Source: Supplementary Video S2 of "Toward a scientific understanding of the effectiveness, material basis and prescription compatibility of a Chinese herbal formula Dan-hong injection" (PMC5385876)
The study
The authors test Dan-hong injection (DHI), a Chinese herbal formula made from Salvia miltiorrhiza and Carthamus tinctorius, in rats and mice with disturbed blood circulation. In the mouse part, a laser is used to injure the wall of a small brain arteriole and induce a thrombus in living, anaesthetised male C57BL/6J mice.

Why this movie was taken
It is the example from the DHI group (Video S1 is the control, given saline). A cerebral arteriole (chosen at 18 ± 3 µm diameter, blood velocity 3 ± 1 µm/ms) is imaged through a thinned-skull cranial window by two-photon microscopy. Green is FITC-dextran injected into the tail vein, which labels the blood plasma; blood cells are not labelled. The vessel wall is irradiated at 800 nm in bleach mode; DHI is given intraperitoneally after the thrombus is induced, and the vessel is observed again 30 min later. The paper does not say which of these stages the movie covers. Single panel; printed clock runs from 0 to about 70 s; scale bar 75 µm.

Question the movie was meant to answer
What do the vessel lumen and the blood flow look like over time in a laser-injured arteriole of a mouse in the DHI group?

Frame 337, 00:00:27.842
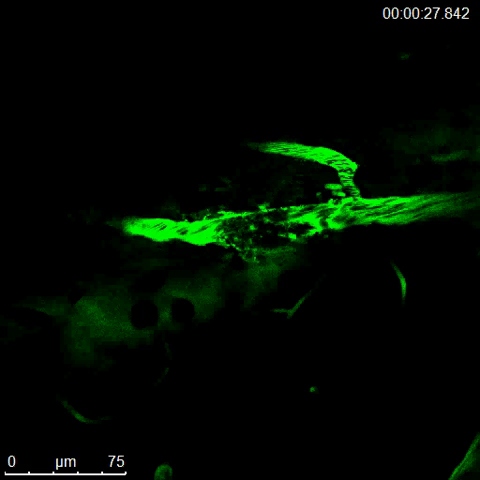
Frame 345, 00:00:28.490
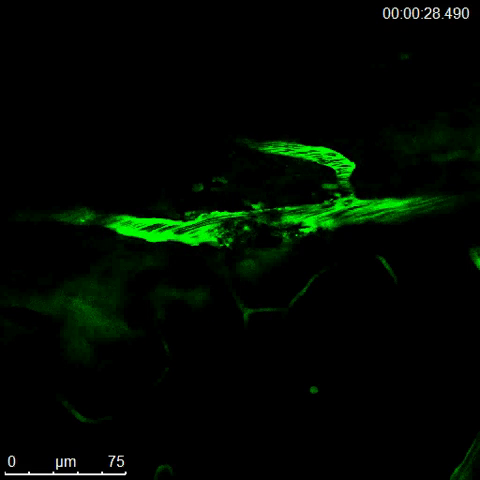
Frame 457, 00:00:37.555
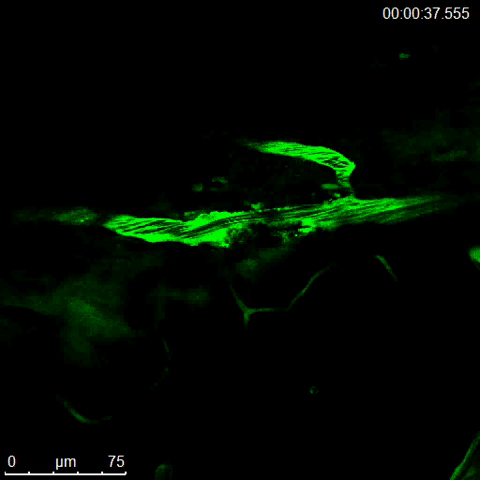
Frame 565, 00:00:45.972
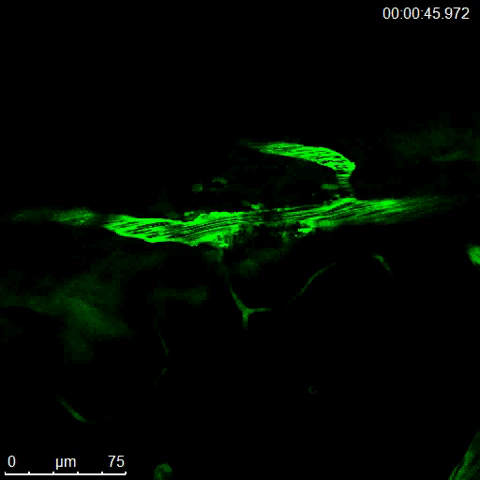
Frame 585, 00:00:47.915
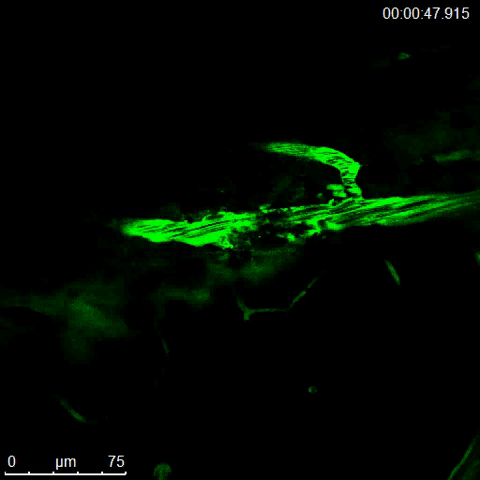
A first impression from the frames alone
Flow resistance follows where cells collect, not how large the loose mass is. Seen: with cell-sized gaps filling the passage beside the core (about 24-29 s), streaks are steep on both sides of the plug (about 0.8-0.9 µm/ms if lines evenly fill each image). From 56 to 66 s a longer mass, up to about 45 µm, builds along the opposite wall, yet streaks stay shallow. Branch streaks change little throughout. Inference: a few cells in the throat cost more flow than a long tail in the wake, so thrombus length or projected area would be a poor measure of obstruction in this vessel.

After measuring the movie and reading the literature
Blood slows while cells fill clot's side passage
In one laser-injured mouse brain arteriole, blood moved slowest during a single episode when dark cells filled the narrow passage beside the clot, but one episode in one vessel cannot show that this passage matters more than the total size of the cell mass.

The claim needs throat filling to predict flow better than mass size does, and that test did not succeed. In a block bootstrap, throat signal exceeds mottled area in correlation strength by 0.14, with an interval from -0.24 to 0.49. Downstream the two tie. Outside the plug episode, throat signal barely predicts flow (-0.21, and 0.08 after 36 s). There is one vessel and one episode.

What is seen is still clear. The movie holds 108 distinct images, 82 of them depth-matched. Moving cells draw slanted streaks, steeper when slower. The passage beside the core loses about half its plasma signal between about 16 and 30 s and recovers abruptly at 36 s. Upstream streaks are steeper than the movie median in 19 of 20 dark-throat images, against 14 of 48 open-throat images. At the plug's peak they reach 28 degrees downstream and just upstream, nominally 0.86-0.88 um/ms, as the first reader found. From 56 to 66 s a mottled mass 38-48 um long lies along the opposite wall beside an open bright lane. Its area matches the plug period's (p 0.94), yet 6 of 13 images are steeper than median, against 7 of 7 during the plug.

Two details of the observation were wrong: the late mass is not larger than the dark area during the plug, and it is not free of cost, since streaks steepen modestly against the clear period. At 7-12 s the largest mass reached both walls downstream of the throat, and streaks had steepened while the throat was only slightly dimmer. This suggests that closure anywhere may count, but a maximum-closure measure predicted no better than the throat. Area also keeps some effect once throat is held constant.

Cause is untested. Slowing may precede filling, though the timing is unresolved; shared clearing at 36 s favours obstruction. A bright patch near the core covaries with flow, so focus contributes something, although the link survives a depth covariate. Segmented streaks support it only weakly, and branch streaks are too noisy to show constancy.

The control movie shows a static clot and cannot test the idea. The paper gives group mean velocities and says clots hardly develop in this movie; it does not describe the plug cycle. That narrowing governs flow is established fluid mechanics and agrees with the nearest opened simulation, PMC3788741. What remains is an illustrative single event, not evidence that clot area is a poor measure.

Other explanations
1. Closure of the cross-section anywhere, not specially the throat. For: frames 93-117; downstream closure adds to throat (partial 0.32-0.36). Against: maximum closure predicts no better than throat (0.47 versus 0.56 in strength; difference interval -0.24 to 0.12) and adds nothing in upstream Radon (partial -0.01). Not shown; it is a variant of the main account, about half of its 0.55.
2. Both throat filling and total mass add resistance. For: area partials 0.25-0.37; downstream tie. Against: area is equal in plug and late mass, yet angles differ. About 0.15.
3. Reverse cause: flow slows first and cells then settle. For: slowing change point 7.1 s against throat 11.7 s; correlation -0.80 with angle leading by 1.3 s versus -0.77 at zero lag. Against: lead not resolved (-9.4 to +12.6 s); both clear together at 36 s. About 0.15.
4. Focus or depth change. For: a bright patch near the core covaries with angle (0.56) and throat (-0.65), and there is slow drift. Against: effect survives depth matching and covariate; the drift is largely one-way while flow slows then recovers. About 0.1.
5. Streak-angle artefact: fast streaks approach vessel tilt and saturated plasma hides cells. Steep plug streaks are plain in raw frames 293-365, but the weaker segmentation result leaves the correlation uncertain. About 0.05.

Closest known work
Nearest opened: PMC3788741 (passages), simulated thrombus shapes in an arteriole, based on mouse images. Same: area stenosis governs velocity, and shape matters more when stenosis is severe. Differs: fixed thrombus, imposed mean flow, local peak velocity.
PMC10771506 (passages): intravital laser-injury clot with computed flow. Same: core and shell, changing occlusion. Differs: cremaster; flow computed, not measured.
PMC5760268 (passages): simulated thrombus growth narrows an arteriole and lowers flow; two-dimensional model.
PMC9198651 (passages): two-photon laser thrombosis in cortical arterioles with line-scan speed and thrombus volume. Same preparation type; differs in following groups over hours, not position within one clot.
PMC13375435 (not opened, abstract opening only): Folts model of cyclic flow reduction by platelet plugs; coronary scale.
What is left as new: one seconds-scale fill-and-clear episode, with streak angle, in one brain arteriole.

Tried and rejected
Whole-box structure tensor: dominated by walls and plasma layers. Window-summed Radon: unstable downstream. Segmented streaks: 1-5 per image, weak result, reported above. A script failed on syntax. Brightness-only mass area: replaced by a texture measure; it had given a correlation of opposite sign (-0.30). 'Closure anywhere' as the better predictor: withdrawn after the head-to-head test. Lead-lag: unresolved. Branch constancy: not claimed. Literature searches found no measured equivalent, in open papers only. Not possible here: other vessels, line scans, pressure or an intervention.

